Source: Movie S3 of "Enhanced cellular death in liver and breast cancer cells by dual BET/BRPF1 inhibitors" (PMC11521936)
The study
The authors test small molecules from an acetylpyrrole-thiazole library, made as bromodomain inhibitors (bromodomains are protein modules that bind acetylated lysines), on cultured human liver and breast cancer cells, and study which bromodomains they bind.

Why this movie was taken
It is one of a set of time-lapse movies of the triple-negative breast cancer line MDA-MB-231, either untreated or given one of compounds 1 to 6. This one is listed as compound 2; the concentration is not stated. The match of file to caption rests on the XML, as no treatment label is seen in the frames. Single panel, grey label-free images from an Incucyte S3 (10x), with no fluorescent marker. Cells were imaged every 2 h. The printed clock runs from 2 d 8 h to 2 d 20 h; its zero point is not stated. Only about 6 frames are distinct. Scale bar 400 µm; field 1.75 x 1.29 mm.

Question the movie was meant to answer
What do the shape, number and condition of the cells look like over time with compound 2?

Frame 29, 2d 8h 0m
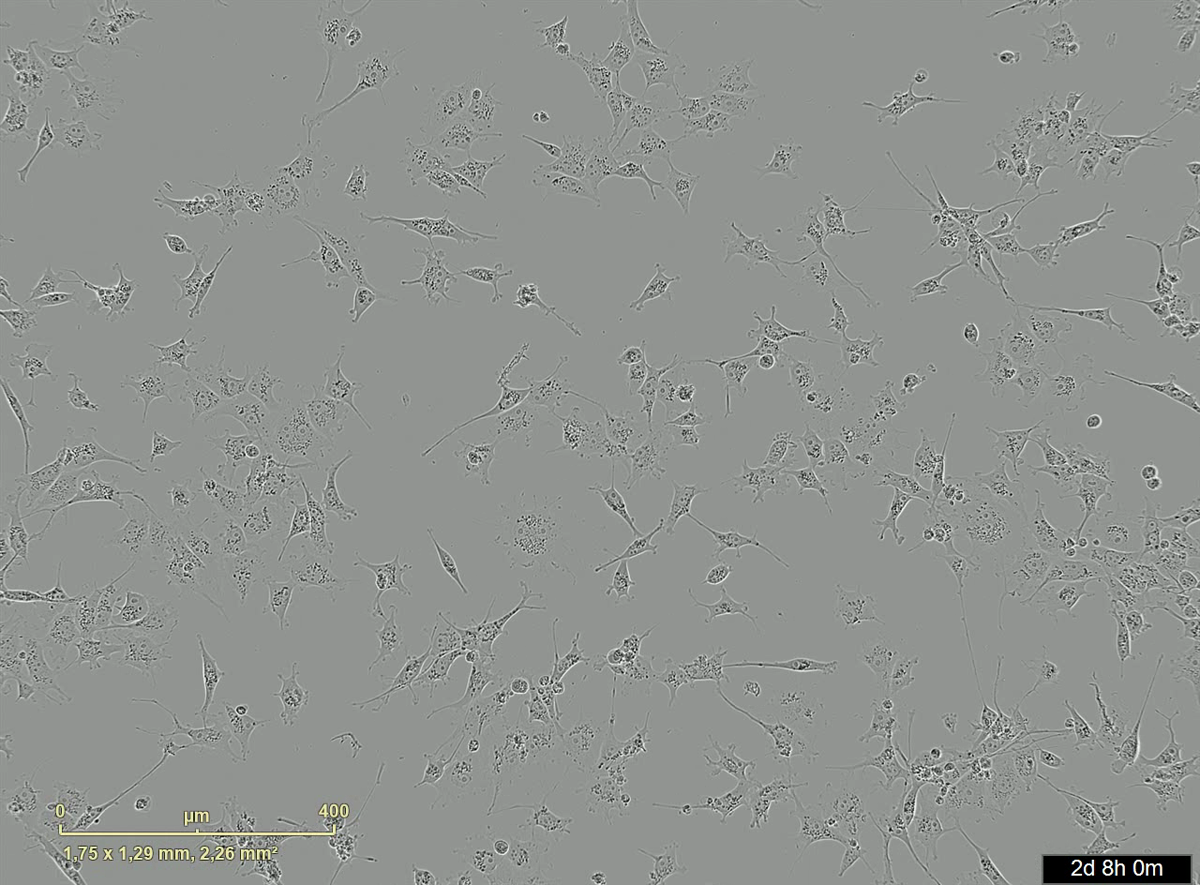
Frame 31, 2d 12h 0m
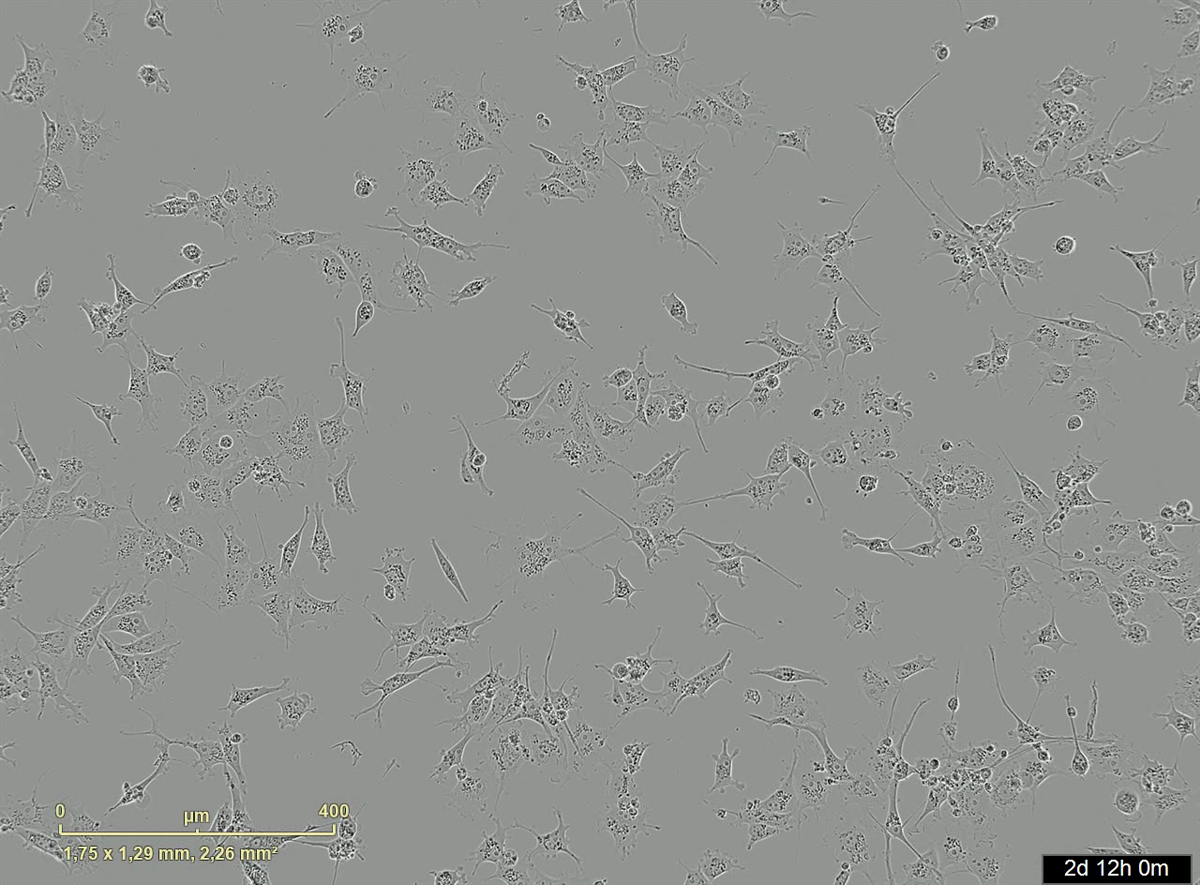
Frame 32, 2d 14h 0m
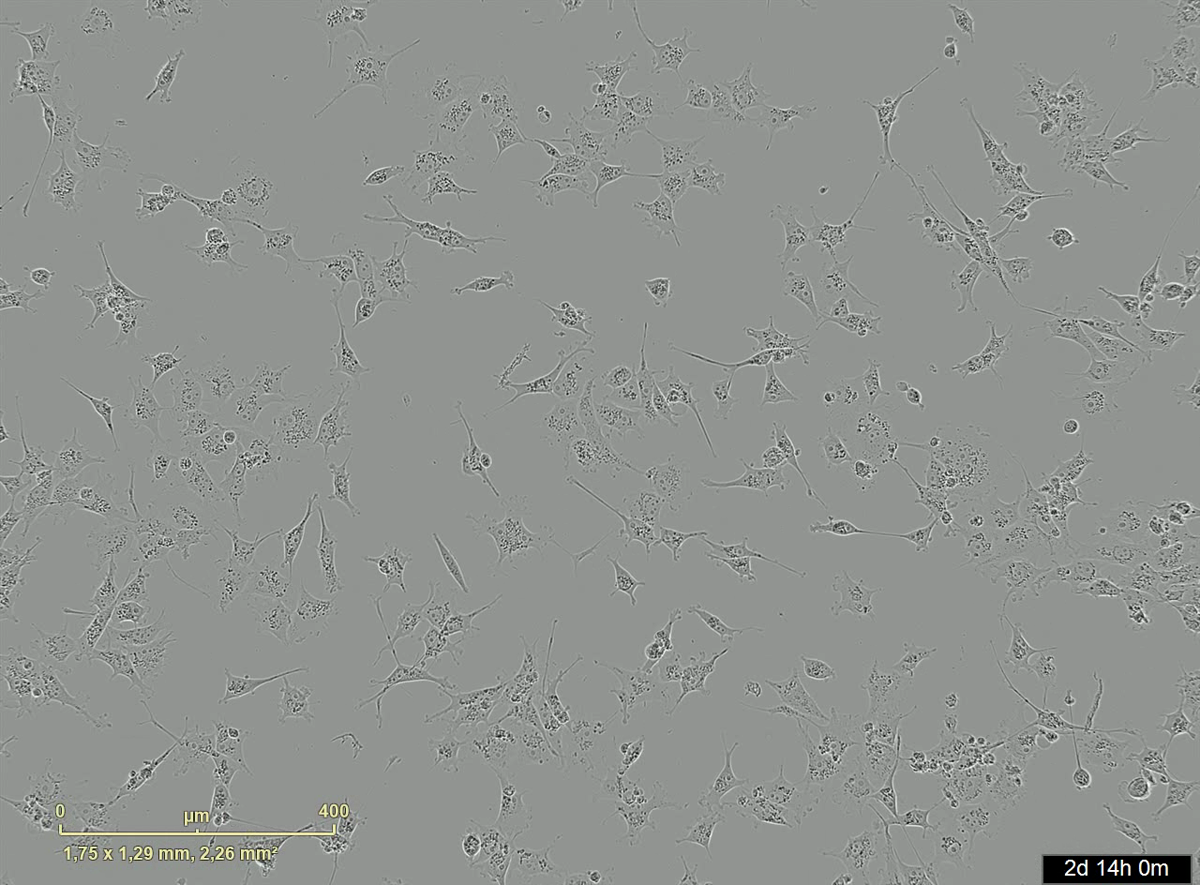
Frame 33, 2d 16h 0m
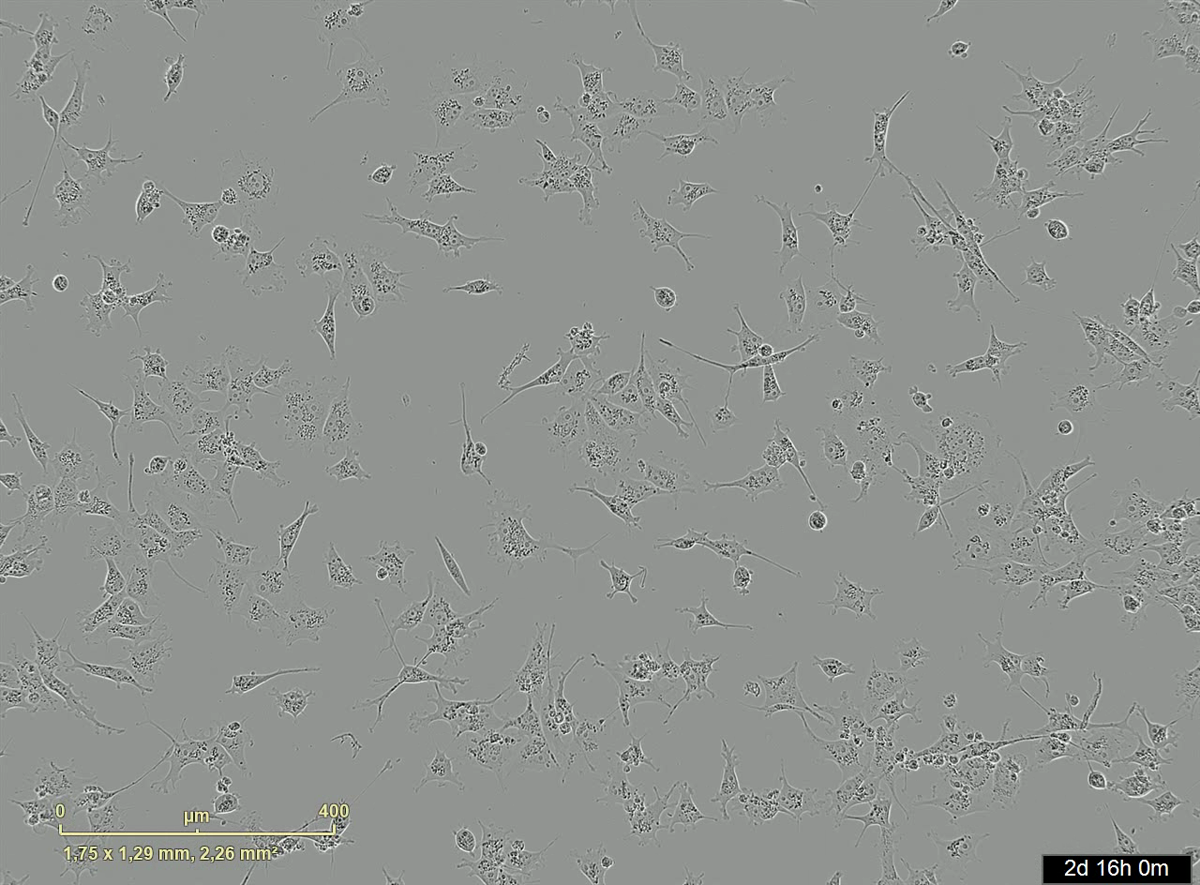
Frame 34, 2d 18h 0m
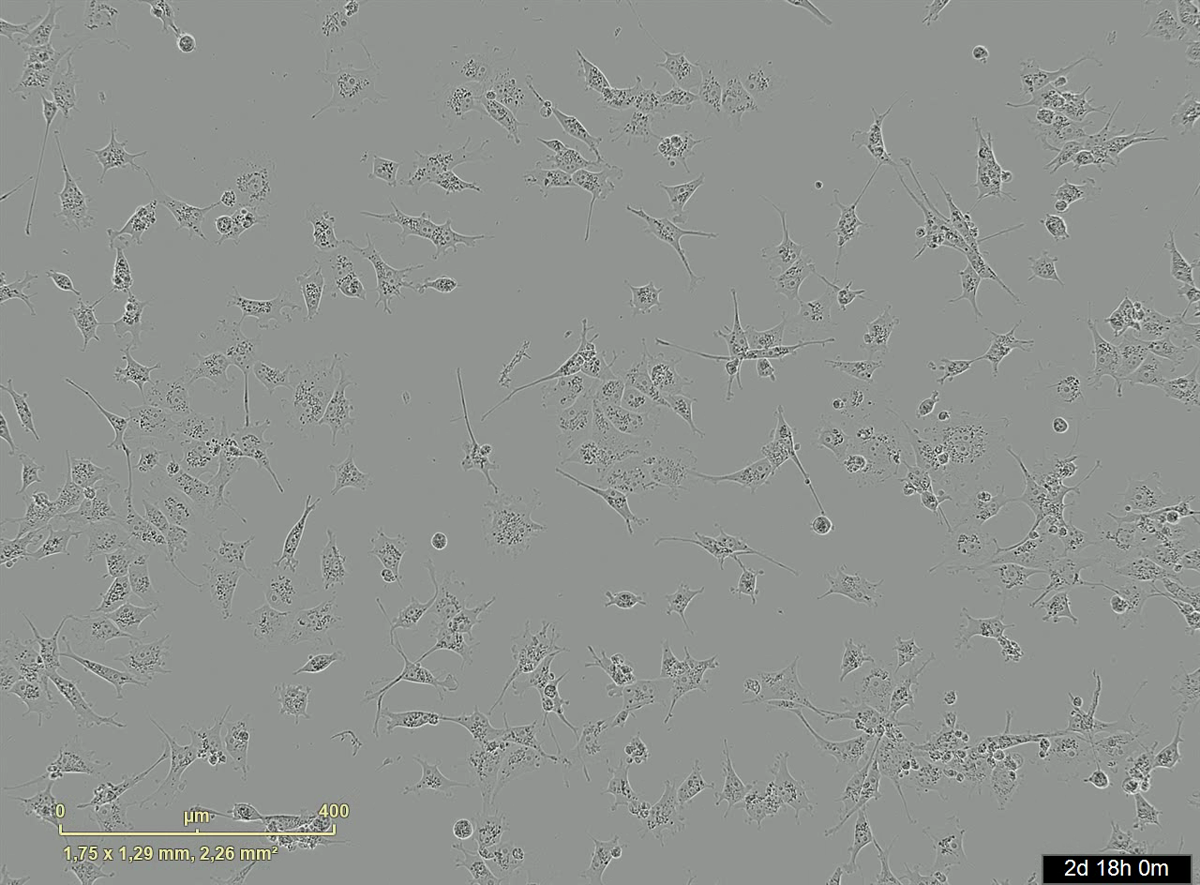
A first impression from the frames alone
One cell stays a ball for about 26 h without dividing, re-spreading or breaking up. Seen: earlier tracking follows this ball from about 1d 18h to 2d 20h, while neighbouring cells round up and flatten again. Known: mitotic rounding normally lasts about an hour, and most balls in the untreated culture flatten or become pairs within about 2 h. Inference: the cell is held in one state, such as prolonged mitotic arrest, viable but unable to adhere, or dying very slowly without fragmenting. Such a long stable state, next to cells that reverse, suggests that at least two kinds of rounding coexist.

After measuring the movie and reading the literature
One small cell stays round for a day
In a drug-treated breast cancer culture, one cell slowly drew in its arms and stayed a compact ball for the last 26 hours of filming, which looks more like a poorly attached cell than one stuck in division, but long-lasting balls also occur without the drug and nothing shows whether this one was alive.

What cannot be tested comes first: these frames have no DNA, adhesion or dead-cell marker, and there is one field per condition. Whether this ball was alive, and whether the drug caused it, stays open.

The observation itself holds for one cell of one. Far to the right of centre in the compound 2 movie, a round cell is followed by eye in 14 of 14 frames from 42 to 68 h, without dividing, spreading or breaking up at 2 h sampling. A permissive tracker agrees from 28 h; a strict one breaks. It keeps a stub or tail until about 46 h, so the near-sphere lasts about 20 h. The more central ball is another cell, round in only three frames.

How it became round is the most useful clue. It was a small drop-shaped cell at about 28 h and drew in its protrusions over many hours. Mitotic-like cells early in this movie go from flat to round within one frame in at least 6 rows inspected. This favours a poorly attached interphase cell over mitotic arrest. Its possible birth from a division near 10 h is an inference through a crowded stretch.

Several measurements do not help or go against this reading. The ball widened from 18-19 to about 22 µm, but other balls were wider too, with medians of 18.2, 20.4 and 22.6 µm over the same periods. I therefore withdraw growth as evidence and give size less weight against mitosis. Its changing interior overlaps that of corpse-like balls in the compound 1 movie. It does move, a median 16.1 µm per 2 h after local drift correction, but a dead cell can roll.

Long-lived balls are not special to compound 2. An untreated one lasted about 14 h, and automatic candidates occur in 4 of 5 other movies opened, mostly not hand-checked.

That more than one kind of rounding exists is plausible. Early in this movie 63 of 86 ball tracks last three or more frames, against 18 of 190 in untreated; compound 6 resembles untreated with 8 of 71. The early wave resembles mitotic delay, but without a DNA marker that too is untested.

The source text, Figures 1 and 2 and Supplementary Figure 1 show no rounding times. Rounded, detached, viable cells are known in this line under other drugs, and after division in other lines. This is a real but ordinary single case.

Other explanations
1. Prolonged mitotic arrest, about 15%. For: long mitotic-like rounding does occur here early: 63 of 86 early tracks last 3+ frames against 18 of 190 untreated, and some last about 18-24 h. Against: gradual rounding with retained protrusions and no plate or pair seen; size no longer excludes it. No DNA marker.
2. Dead or slowly dying cell, about 25%. For: the paper reports death with these compounds; compound 1 has fixed balls lasting up to 27 frames; another late compound 2 ball blebbed after about 16 h. Against: movement in every interval, sharp halo and no shrinkage to the end. Only a dye would settle it.
3. Several cells in turn, or linking artefact, about 5%. For: true of the central site; the strict tracker breaks. Against: isolated object followed by eye in 14 of 14 frames.

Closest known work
Nearest: PMC8124513 (opened by keyword): time-lapse to 48 h of C33a and SW620; most floating cells arise during or shortly after division, sometimes only one daughter, and can re-attach. Same: a possible daughter that stays round and poorly attached. Different: other lines, no drug, rounding right after division instead of many hours later. Left as new: one MDA-MB-231 cell in a compound 2 movie that rounds late and gradually.
PMC5431940 (opened): metformin + 2-DG makes MDA-MB-231 round and detach, mostly viable, growing when reseeded. Different drug; viability proven there, not here.
PMC11187114 (opened): mdivi-1 rounds and detaches viable MDA-MB-231 and MCF-7 that re-adhere. Different drug.
PMC5650293 (abstract only): Wee1 inhibition and prolonged mitotic arrest in breast cancer cells.
PMC12443052 (abstract only): BRD4 regulates Aurora B in mitosis; relevant at most to the early wave.
PMC11521936: source, opened.

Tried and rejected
Growth of the ball as a sign of life: rejected after the focus control showed other balls wider over the same frames. Two other late compound 2 balls, frames 18-25 and 21-28, did not widen (17.5 to 16.0 and 17.5 to 15.3 µm), but they end before the widest frames. Size as proof against mitosis: weakened by the same control. Central ball (815,525): a different cell. First radius fit did not recentre, replaced in a check. One detector run printed nothing, rerun. 14 px tracking breaks the target; 27 px tracking follows it but swaps neighbours in the confluent untreated movie, so the counts are not clean rates.

